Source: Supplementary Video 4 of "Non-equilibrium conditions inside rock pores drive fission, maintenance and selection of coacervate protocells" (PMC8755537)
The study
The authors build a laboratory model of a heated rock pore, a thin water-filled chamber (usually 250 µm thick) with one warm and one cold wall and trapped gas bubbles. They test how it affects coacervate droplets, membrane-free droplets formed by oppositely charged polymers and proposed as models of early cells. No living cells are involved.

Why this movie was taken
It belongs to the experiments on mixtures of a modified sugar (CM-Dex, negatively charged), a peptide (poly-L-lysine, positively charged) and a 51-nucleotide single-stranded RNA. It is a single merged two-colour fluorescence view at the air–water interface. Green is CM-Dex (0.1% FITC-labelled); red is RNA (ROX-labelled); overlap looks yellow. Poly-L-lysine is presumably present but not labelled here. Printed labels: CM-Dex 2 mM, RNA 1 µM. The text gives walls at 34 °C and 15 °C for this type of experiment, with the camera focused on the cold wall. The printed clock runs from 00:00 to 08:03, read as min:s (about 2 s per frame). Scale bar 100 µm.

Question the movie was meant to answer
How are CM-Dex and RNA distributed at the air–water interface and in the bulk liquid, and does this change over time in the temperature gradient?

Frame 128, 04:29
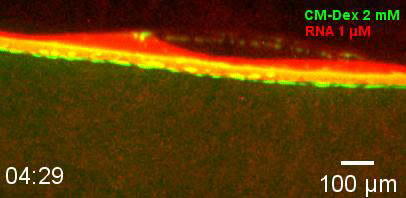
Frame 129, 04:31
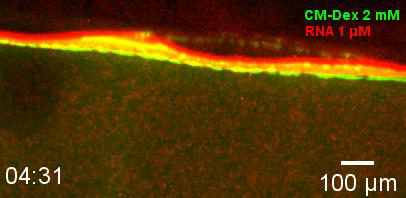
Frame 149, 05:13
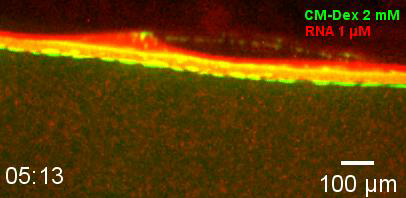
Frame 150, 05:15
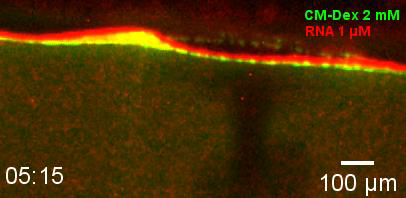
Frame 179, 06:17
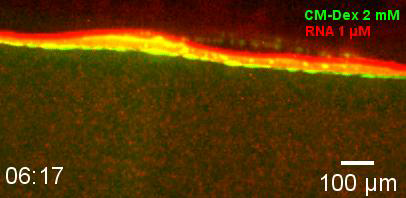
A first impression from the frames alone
A second CM-Dex-rich sublayer repeatedly forms near the gas side of the shared band. Seen: late in quiet intervals (04:08-04:29, 05:03-05:13, about 07:06, 08:03) CM-Dex peaks twice across the band, just inside the RNA rim and again at the liquid-side bodies, with a weaker middle. The gas-side peak weakens or disappears at rewetting (clearest at 05:15) and returns during drying. A similar bright line was present before beads existed (00:40-01:37). CM-Dex rarely reaches the display ceiling, so the two peaks are probably real differences in CM-Dex signal. A simple wedge of liquid thickening away from the contact line would not give a gas-side peak. Inference: evaporation may concentrate CM-Dex at the drying side into a distinct mixed phase. A fold in meniscus thickness or the optics of the curved edge could also do this.

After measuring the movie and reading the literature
Polymer line at drying edge, beads behind it
In this one movie the modified sugar does show two bright lines across the edge band, but the gas-side line was there before any beads existed and the second line is the row of beads; a movie without RNA shows the same arrangement, so a special new phase is not needed, although none was ruled out.

What could not be tested comes first. The movie has no inert dye, no depth and no labelled polylysine, and red is clipped across nearly the whole band. It therefore cannot show whether the gas-side line is a separate phase. It comes from one bubble edge.

The double CM-Dex peak is real. Late in quiet intervals two maxima lie about 32 µm apart, and green is seldom clipped on the gas-side one. The pattern repeats: over five rewettings the two-peak fraction fell in 19 of 20 event-region pairs, and it rose through drying in 24 of 24 interval-region pairs.

The reading that a second sublayer keeps forming there goes too far. The gas-side line brightened in four of four regions during the first 24 frames, before beads existed. What is added later is the bead row at the liquid edge. Followed by itself, the gas-side line ended quiet intervals brighter in only 9 of 24 cases. Whether the two lines are resolved depends mainly on band width; time since rewetting adds a little at equal width.

Some measurements go against a purely geometric account. On the flank and right the line does brighten in several intervals. At 05:15 a third to three quarters of the excess signal disappeared, which sliding and overlap do not explain. At most smaller events 67-112% remained. On the right, some later gas-side dots look like beads stranded at 05:15 (by eye).

One of three other movies is a clear comparison. Video 1, without RNA by its match to Fig. 3c, shows the line first and then line, gap and beads. Video 2 is weak and Video 3 cannot be scored. In the RNA series, an outer line is clear by eye with no RNA and at 5 µM but not at this movie's 1 µM, so still figures at matching conditions do not settle it. An interface line also appears below the concentration where coacervates form.

The authors draw droplets at the low middle of a curved meniscus. Viewed face-on, that would put the contact line outside and the beads inside. Evaporation at the contact line, with larger droplets kept out of the thin wedge, is my preferred cause, but it is inferred. The nearest opened paper describes this arrangement in drying emulsions; dextran rings are also known. The source pictures the arrangement without discussing the double profile. Only the counts for this movie are new.

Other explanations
A. Meniscus depth or edge optics alone, about 20%. For: 250 µm deep chamber, 5X widefield, curved meniscus in Fig. 1b, resolution of the peaks follows width. Against: brightening in frames 5-24 in 4 of 4 regions while the line sits still for part of that time, and pinning on the right after 05:15. Not separable without an inert dye. B. A distinct CM-Dex-rich mixed phase that rain dissolves and drying rebuilds, about 7%. For: real line; partial regrowth in 9 of 24; large loss at 05:15. Against: line precedes beads; it did not rise in 15 of 24; Video 1 shows it without RNA; a bright interface line appears below the coacervation threshold (Supplementary Fig. 3.2). Video 1 does not exclude a polymer-rich phase without RNA. C. Beads stranded at the contact line, about 3% as the whole cause; likely part of it on the right after 05:15 (by eye). Against: line predates beads and is smoother along its length (roughness 8-15 against 14-18), a modest difference. D. Clipping or channel shift: below 2% for green; isolated residue spots align within 0-3 px.

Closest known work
PMC7483418 (opened, passages), nearest: in drying emulsion drops the meniscus confines droplets away from the contact line and solute forms a coffee ring in the droplet-free zone. Same: solute line outside, droplets inside. Differs: oil and surfactant, sessile drop, no rain. PMC8755537 (source, opened): same arrangement pictured in several mixtures; double profile and its reset not described. PMC8954583 (opened, passages): labelled dextran ring at a contact line. Differs: uncharged, no RNA or polylysine. Seen only as abstract openings, not opened: PMC7592044, PMC10847435, PMC8160217. Left as new: only the count of how the two peaks separate during drying and merge at rewetting in this one movie.

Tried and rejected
Channel misregistration of 5 px: isolated spots align within 0-3 px, the larger value comes from band bleed. Green clipping as the cause: rejected. Ridge simply conserved at every rewetting: rejected for 05:15. Ridge regularly growing in quiet intervals: only 9 of 24. Width as the only factor: not quite, time adds 0.10-0.14 at 16-19 px. Two-peak count in Video 3: discarded. RNA profile in the band: impossible, red clipped.

